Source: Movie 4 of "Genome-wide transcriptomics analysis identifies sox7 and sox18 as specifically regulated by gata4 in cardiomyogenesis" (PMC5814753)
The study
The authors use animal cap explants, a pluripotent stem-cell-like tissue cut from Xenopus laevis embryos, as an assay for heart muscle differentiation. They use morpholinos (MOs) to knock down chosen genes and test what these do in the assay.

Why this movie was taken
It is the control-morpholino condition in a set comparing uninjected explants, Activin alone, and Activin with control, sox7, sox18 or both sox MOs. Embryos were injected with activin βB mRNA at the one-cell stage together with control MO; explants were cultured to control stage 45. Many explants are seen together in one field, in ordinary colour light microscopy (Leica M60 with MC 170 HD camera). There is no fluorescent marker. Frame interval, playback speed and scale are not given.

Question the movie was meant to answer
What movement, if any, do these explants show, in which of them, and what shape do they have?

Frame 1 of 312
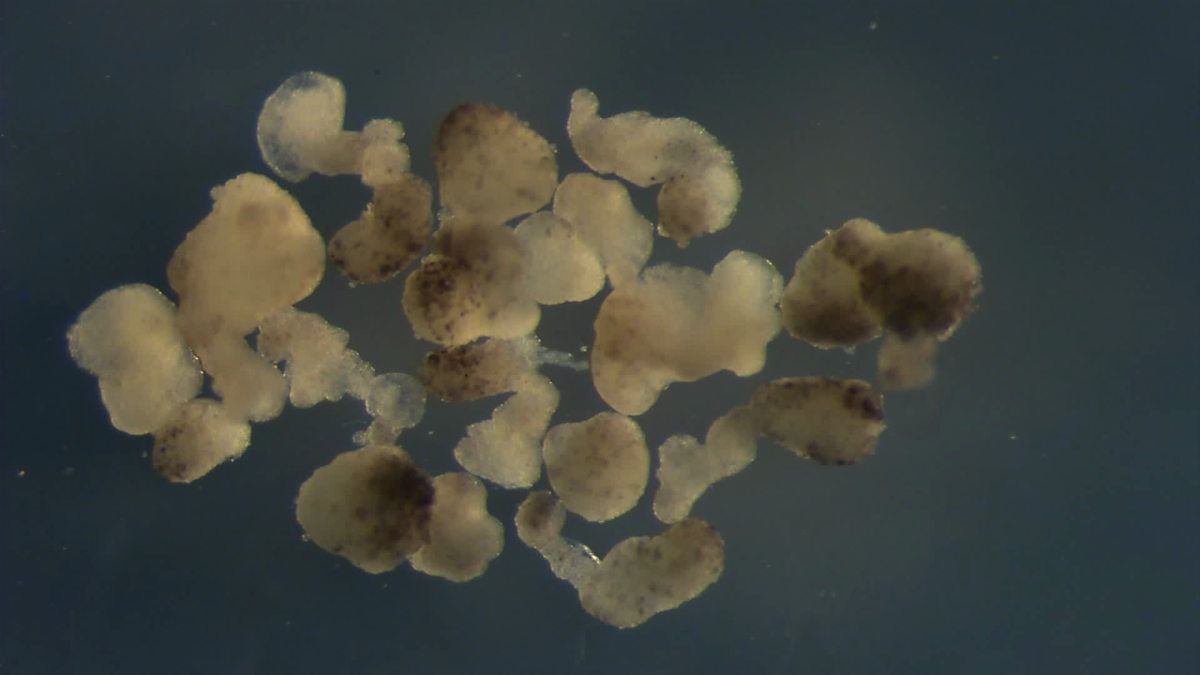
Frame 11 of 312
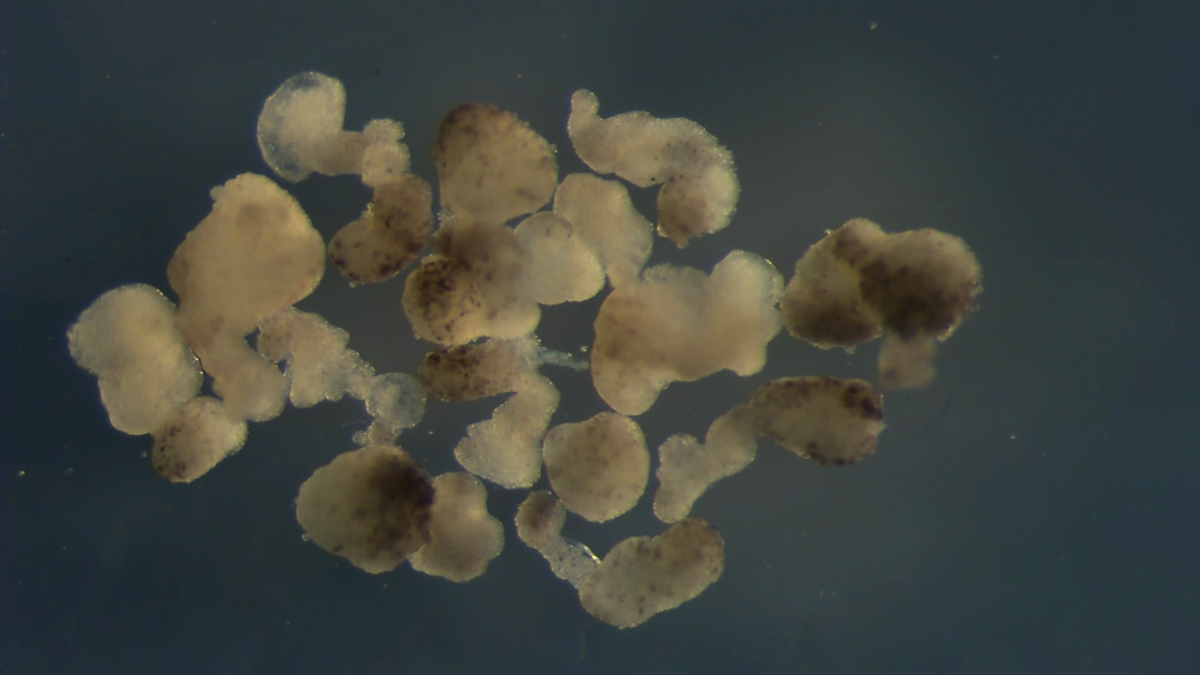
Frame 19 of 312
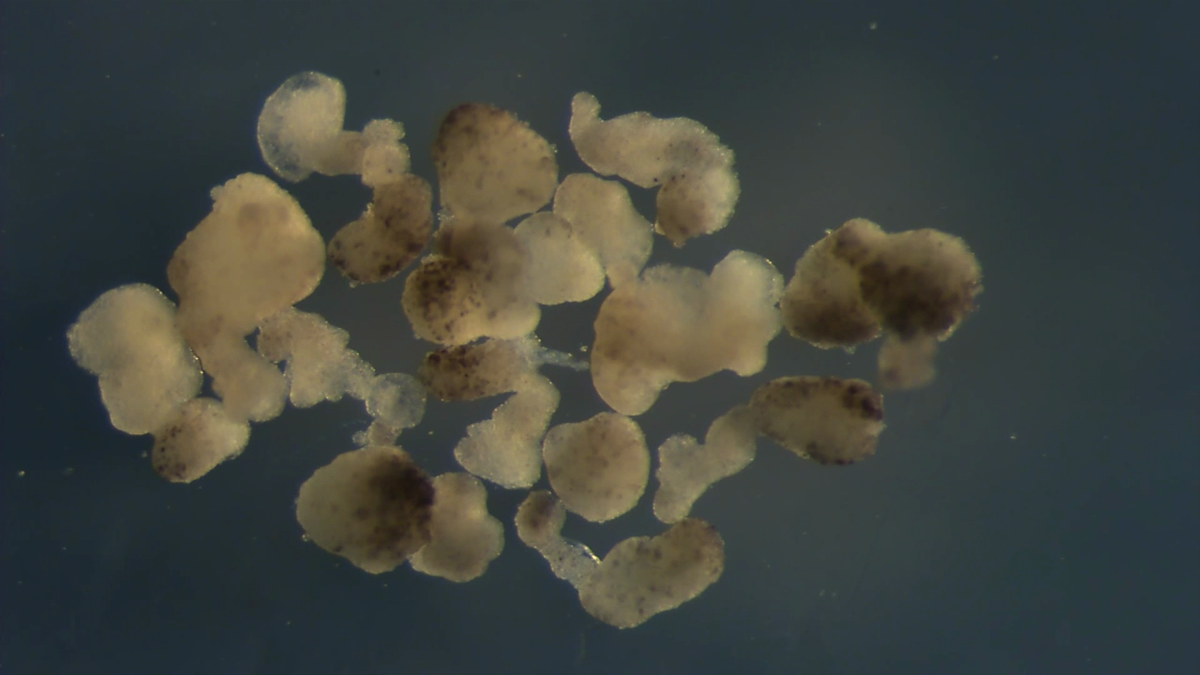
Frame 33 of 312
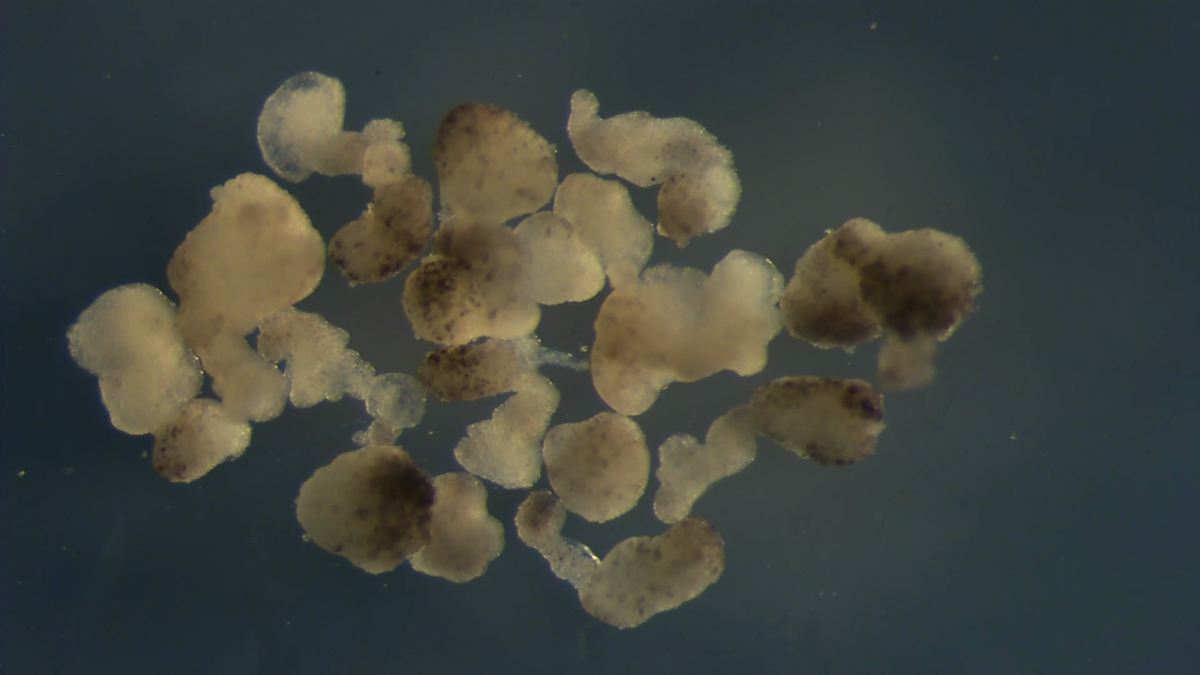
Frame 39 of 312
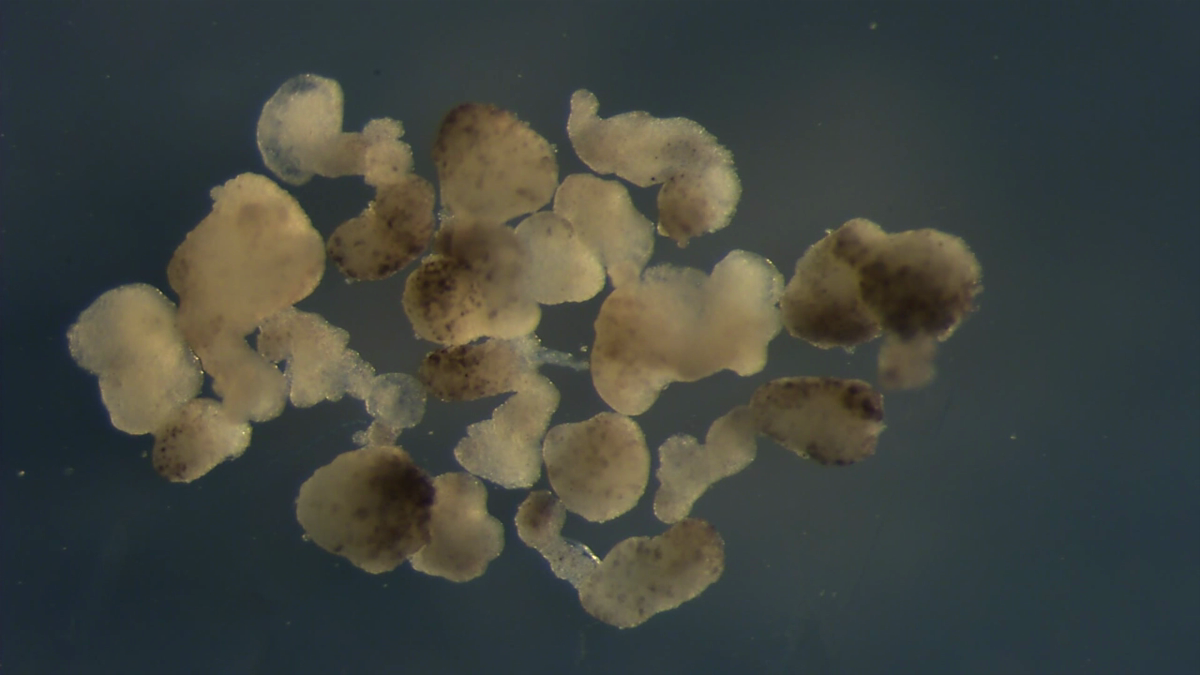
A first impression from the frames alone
Each explant keeps its own steady rhythm. The frame-by-frame notes put peaks near 20, 81, 147, 208 and 271 in the narrow-tipped explant, 43, 113, 188 and 256 in the jointed one, and 12, 89, 165, 238 and 312 in the small pigmented one. Intervals within a piece vary by only a few frames, but the means differ (about 63, 71 and 75), so relative phases slide. Fixed sites, similar stroke size and full return favour self-excited muscle over dish movement or cilia. Cardiac pacemaking is the best inference, but there is no marker, and rhythmic skeletal-type activity remains possible. The control MO has therefore left autonomous contractile tissue in several pieces.

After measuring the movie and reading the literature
Separate frog heart explants beat at different paces
Three small pieces of frog embryo tissue, induced to form heart muscle, each twitched regularly in one dish without a shared beat, as expected of separate pieces of beating tissue.

The decisive tests of mechanism, calcium imaging and cardiac versus skeletal staining in these explants, cannot be run on a movie, so pacemaking and cardiac identity are inferred.

What is seen: all 3 of 3 named explants contract, relax and contract again at regular intervals. The narrow-tipped explant beats every 62.8 frames, the jointed one every 70.6 and the small pigmented one every 75.5, with standard deviations of 2 to 4 frames. The reader's peaks are right almost to the frame. Taken together the three differ more than they vary (permutation p=0.004). But this rests on the tip explant: jointed and pigmented cannot be told apart (p=0.20, three intervals each), and their relative phase stays at 0.68-0.76. So distinct rhythms are shown for 2 of 3 pairs.

A fourth piece beats seven times at 39.9 frames. Slower movements near 94, 107 and 146 frames have only two or three beats. Of 16 regions tracked, some share a neighbour's timing, probably by pushing, one is irregular, and a weak bottom piece has nearly the same period as the fourth piece without contact. 'Each explant keeps its own rhythm' is therefore too broad.

Strokes are below one pixel on average over the window, repeat in direction and return to near rest, while debris stays almost still. Shaking of the dish would give one phase, and frame duplication adds only jitter.

Rhythms appear in 3 of 5 other movies, with several periods in one field in 2 of 4 multi-explant movies. The sox7+18 movie has 1 of 214 periodic tiles, and the uninjected one 3 of 86, against 83 of 178 here. Injected rhythms were recovered in 4 to 6 of 9 tiles, so the negatives are good but not absolute, and uninjected pieces drift.

The best explanation is ordinary: separate pieces of self-excited muscle without a common driver. Cardiac identity comes from the paper's myl2-GFP explant, myl2 and tnni3 with control morpholino and 42 of 48 beating versus 0 of 50 uninjected. Skeletal twitching in a single piece remains possible.

The paper reports and counts beating; I found no intervals. Different steady intervals in separate chick fragments (PMC7552607) and cell clusters (PMC8178324) are known, leaving only the values in frog explants as new.

One side lead: in the sox7-morpholino movie one site followed 8 of 10 beats of its neighbour and missed two completely. It resembles conduction block, but is a single case with untested cause.

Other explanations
1. Dish, stage or camera movement: about 1%. Different periods in one field and a nearly still debris window.
2. Video re-timing or compression: below 1%. Duplicates recur every 12-18 frames in the two files listed, unlike the beat periods.
3. Cilia: about 1%. Uninjected pieces drift and turn, which fits cilia, without periodic returning strokes; drift weakens that negative.
4. Skeletal muscle twitching: about 5-10%. High activin induces dorsal muscle in caps (PMC8282838). Against: regular pacing, loss with sox7/18 MOs, myl2/tnni3. Not excluded in any single explant.
5. Passive pushing: probable for neighbours of the pigmented piece; cannot explain the tip explant's distinct rhythm.
6. Weak coupling or near-equal rates in the jointed and pigmented pieces: about 20% that they are not independent. For: phase 0.68-0.76 over three beats. Against: no contact, and intervals are not equal beat by beat (69.3/75.3/67.3 versus 77.6/75.9/72.9).

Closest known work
Nearest: PMC7552607 (passages opened): chick atrial and ventricular fragments keep constant rhythms with different inter-beat intervals and synchronise, including 1:n, once attached. Same: separate pieces of beating tissue hold their own interval. Differs: cut heart fragments, not induced pluripotent caps. Left as new: only interval values for Activin-induced Xenopus caps in an existing movie.
PMC8178324 (passages opened): separate cardiomyocyte clusters have different intervals and synchronise on contact. Same principle; mouse and hES cells.
PMC5814753 (source): same movie, beating reported and counted, no intervals found.
PMC4798847 (passages opened): GATA4 cap transplants beat; GATA4 induces cardiac not skeletal muscle in caps. No rates in the passages read.
PMC8282838 (passage opened): activin dose and muscle, supports the skeletal rival.
PMC6411699 (opened): no match for beating.
PMC5684290: search result only.

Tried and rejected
Common phase or stage shake (rejected). Fourier maps at fixed periods: 312 frames leak strong beaters into every period; not used. First tile analysis of Movies 2 and 7 was swamped by drift; repeated with band-pass and injection. That test is imperfect: injected 0.3 and 0.6 px rhythms were found in only 4 and 6 of 9 tiles, with 2 and 6 positive tiles outside the counted window, probably at the injected block's edges, and it often returns a multiple of the period, so its lags are not quoted as periods. A 2:1 lock of the 39.9-frame and 75.5-frame pieces was rejected (2 x 39.9 = 79.8). Individual edges were not tracked; window registration and principal components were used instead.

